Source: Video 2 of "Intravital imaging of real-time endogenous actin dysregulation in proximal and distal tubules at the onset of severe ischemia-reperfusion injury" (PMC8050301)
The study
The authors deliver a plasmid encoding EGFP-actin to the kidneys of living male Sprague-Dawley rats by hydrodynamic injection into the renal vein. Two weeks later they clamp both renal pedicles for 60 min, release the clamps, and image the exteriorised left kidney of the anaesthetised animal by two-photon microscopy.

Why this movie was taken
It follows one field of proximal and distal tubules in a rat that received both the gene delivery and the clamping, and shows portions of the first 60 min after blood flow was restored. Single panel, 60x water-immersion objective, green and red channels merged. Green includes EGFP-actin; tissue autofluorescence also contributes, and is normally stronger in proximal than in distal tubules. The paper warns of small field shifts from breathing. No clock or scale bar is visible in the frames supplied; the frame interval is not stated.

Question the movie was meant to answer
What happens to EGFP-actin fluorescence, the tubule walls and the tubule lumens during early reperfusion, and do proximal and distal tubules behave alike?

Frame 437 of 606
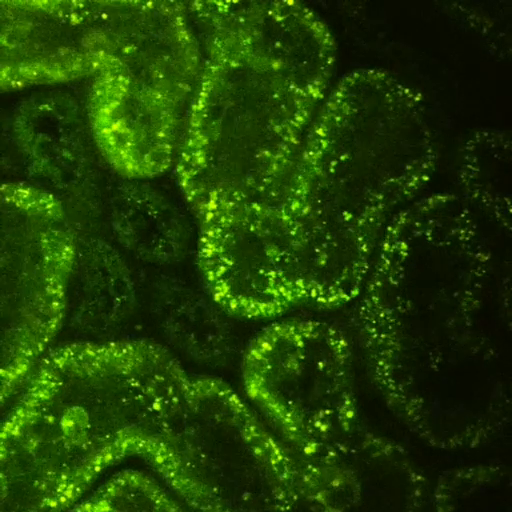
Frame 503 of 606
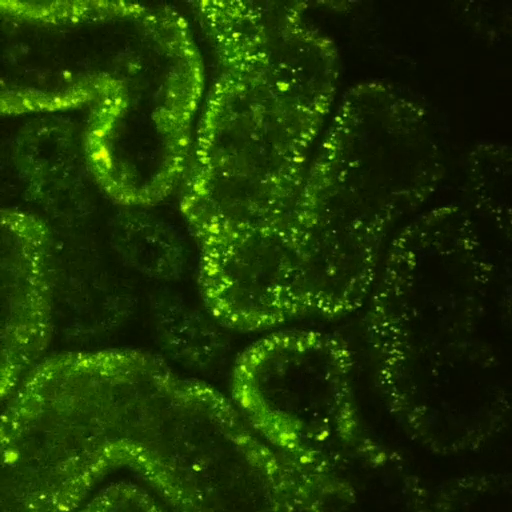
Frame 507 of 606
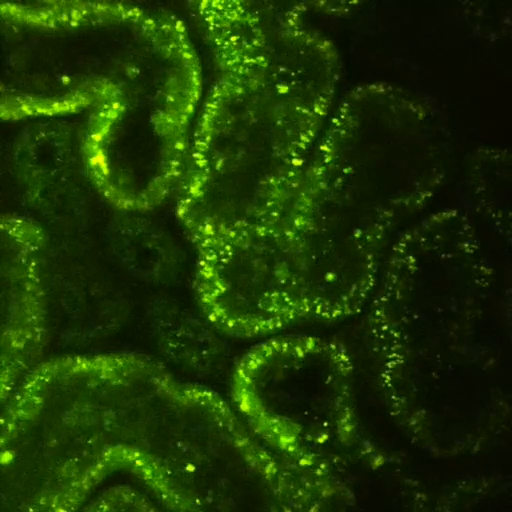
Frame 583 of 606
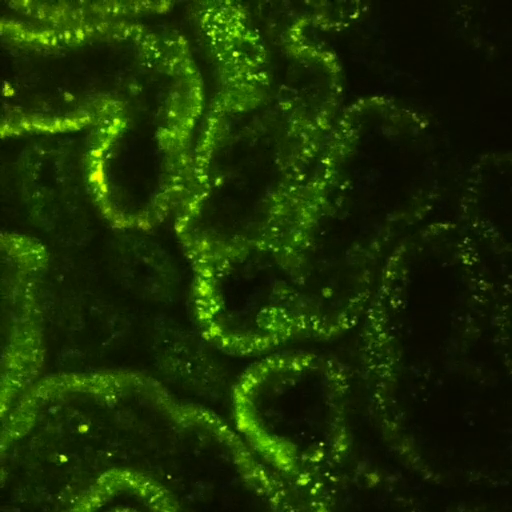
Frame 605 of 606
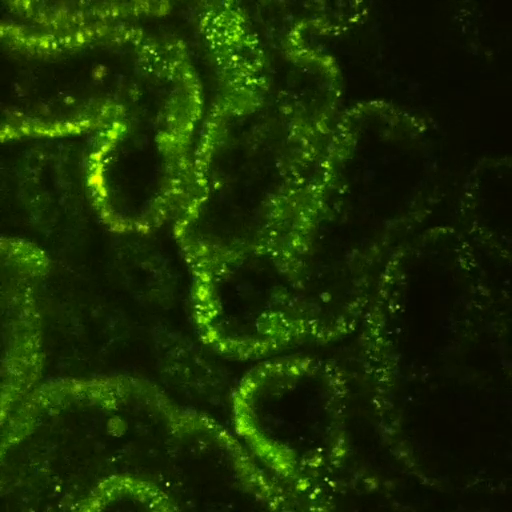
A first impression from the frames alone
Late one-way debris transport passes bodies that remain stationary in the same lumen. A bright clump comes in from the field edge in the upper-left lumen and a similar body is farther along by frame 605, while two small bodies visible from about frame 484 keep their places relative to the wall for over 100 frames. Debris also travels along the bent tubule. Inference: fluid moves, and the stationary bodies are tethered to epithelium or caught in slow flow near a wall. Tethered bodies could be detaching cells still held by thin processes. The identity of the two clump sightings is not certain.

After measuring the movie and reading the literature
Drifting debris passes fixed specks in kidney tubules
Near the end of a film of one rat kidney recovering from blocked blood flow, shed clumps wobble along two tubules while a few small specks stay put relative to the wall; whether the specks are wall just out of focus, stuck debris or debris in still fluid cannot be told from one focal plane.

After an hour without blood, proximal tubule cells shed fragments into the lumen. Does the end of this movie show some carried off while others hold on? Attachment and fluid flow were not tested and cannot be from one focal plane.

The motion is real: 3 of 3 followed clumps travel while the wall does not. The upper-left clump is followed at every decoded frame from 577 to 603 and probably to 605. It loiters at the edge, tumbles, steps back about 4.6 pixels once, zigzags, then accelerates; it advances about 94 pixels while the wall shifts 1-2 pixels sideways. 'One-way' is therefore too strong.

The fixed specks are mostly real: 4 of 5 stay with their wall. A and B, visible from about frames 449 and 441, sink with the field by about 37 pixels and scatter 0.6-0.9 pixel around the wall, no more than two wall patches scatter around each other. A middle-tubule speck matches its own wall to about a pixel. One lower-left speck goes the other way: it slid 16 pixels before stopping. The clump passes A, well to the luminal side, and never reaches B. Moving and fixed bodies share 2 tubules in one animal. I could not count all bodies: the automatic linker missed the known clumps.

Why specks stay put is open. B appears on a wall bulge and A at the edge of haze grading into the wall; both dim while the wall ends as bright as before, though wall brightness fluctuates. In Video 1, taken at 24 hours, 3 of 3 bodies that seem to float in the lumen move with the wall. I favour epithelium, or debris on it, at or just outside focus (about 60%), over debris resting in slow near-wall fluid (25%, favoured by the speck that slid) and cells on thin processes (10%; no thread seen from A). By the Fig. 4D bar, read by eye, these are 3-5 micrometre fragments, not cells.

The source paper already reports antegrade, retrograde and 'bidirectional' debris movement, citing this movie. Figures 2-7 and the supplement do not separate fixed from moving bodies. The nearest outside parallel is bacteria in rat tubules: adherent ones stay, others are flushed. What remains new is small: a few wall-following specks beside moving clumps. A z-stack through A and B would settle attachment.

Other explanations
(1) Free debris come to rest in slow fluid near a wall: about 25%. For: speck a slid and then stopped; the clump moved only 1.7 px in x (597-599) after coming as near the wall as A, and 49 px when further out. Against: the clump was also slow at 571-589 while further out; A and B stay within error for about 100 frames and are in view for about 160. (2) Detaching cells held by thin processes: about 10%. For: shedding occurs in this field. Against: wall-aligned averages show no thread from A, only haze; specks are smaller than cells; speck a moved. Thin or out-of-plane threads are not excluded. (3) Dirt or camera pattern: under 2%; the specks move with the tissue. (4) Clump motion from breathing: under 3%; it moves about 94 px while the wall moves 1-2 px in x. (5) Two different clumps: unlikely for 577-603, about 15% for 603-605. The explanations for the specks may differ from speck to speck.

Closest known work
Nearest: PMC8050301 (source, opened), the same movie: reports debris carried both ways and casts. Left as new: only that some specks in the same lumens stay with the wall meanwhile. PMC3044688 (opened, passages): bacteria in live rat proximal tubules; most are flushed, adherent ones stay, a mass is filmed moving about 70 um in 70 s. Same: carried masses and wall-attached bodies; differs: bacteria, not ischemic debris. PMC8988037 (review, opened, passages): lists earlier work on blebbing and tubular flow, no such comparison in what I read. PMC12996993 (search opening only): casts obstructing tubules after rat kidney ischemia, fixed tissue. PMC8838648 (opened, passages): albumin imaging, not a match. Hall et al., cited by the source for ghost tubules, was not found and not read.

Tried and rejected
Automatic spot linking failed its positive control: it missed the known moving clumps. Two tracking scripts failed on the black frame 505 and were rewritten. Threads sought by averaging: none from A, haze around B. 'Slow near the wall, fast in the middle': mixed. Colour ratio (clump 0.94, A 0.67, B 0.58): dropped, clump saturated in green. Absolute speed: no frame interval. Nine searches gave no paper comparing fixed and moving debris in one tubule.

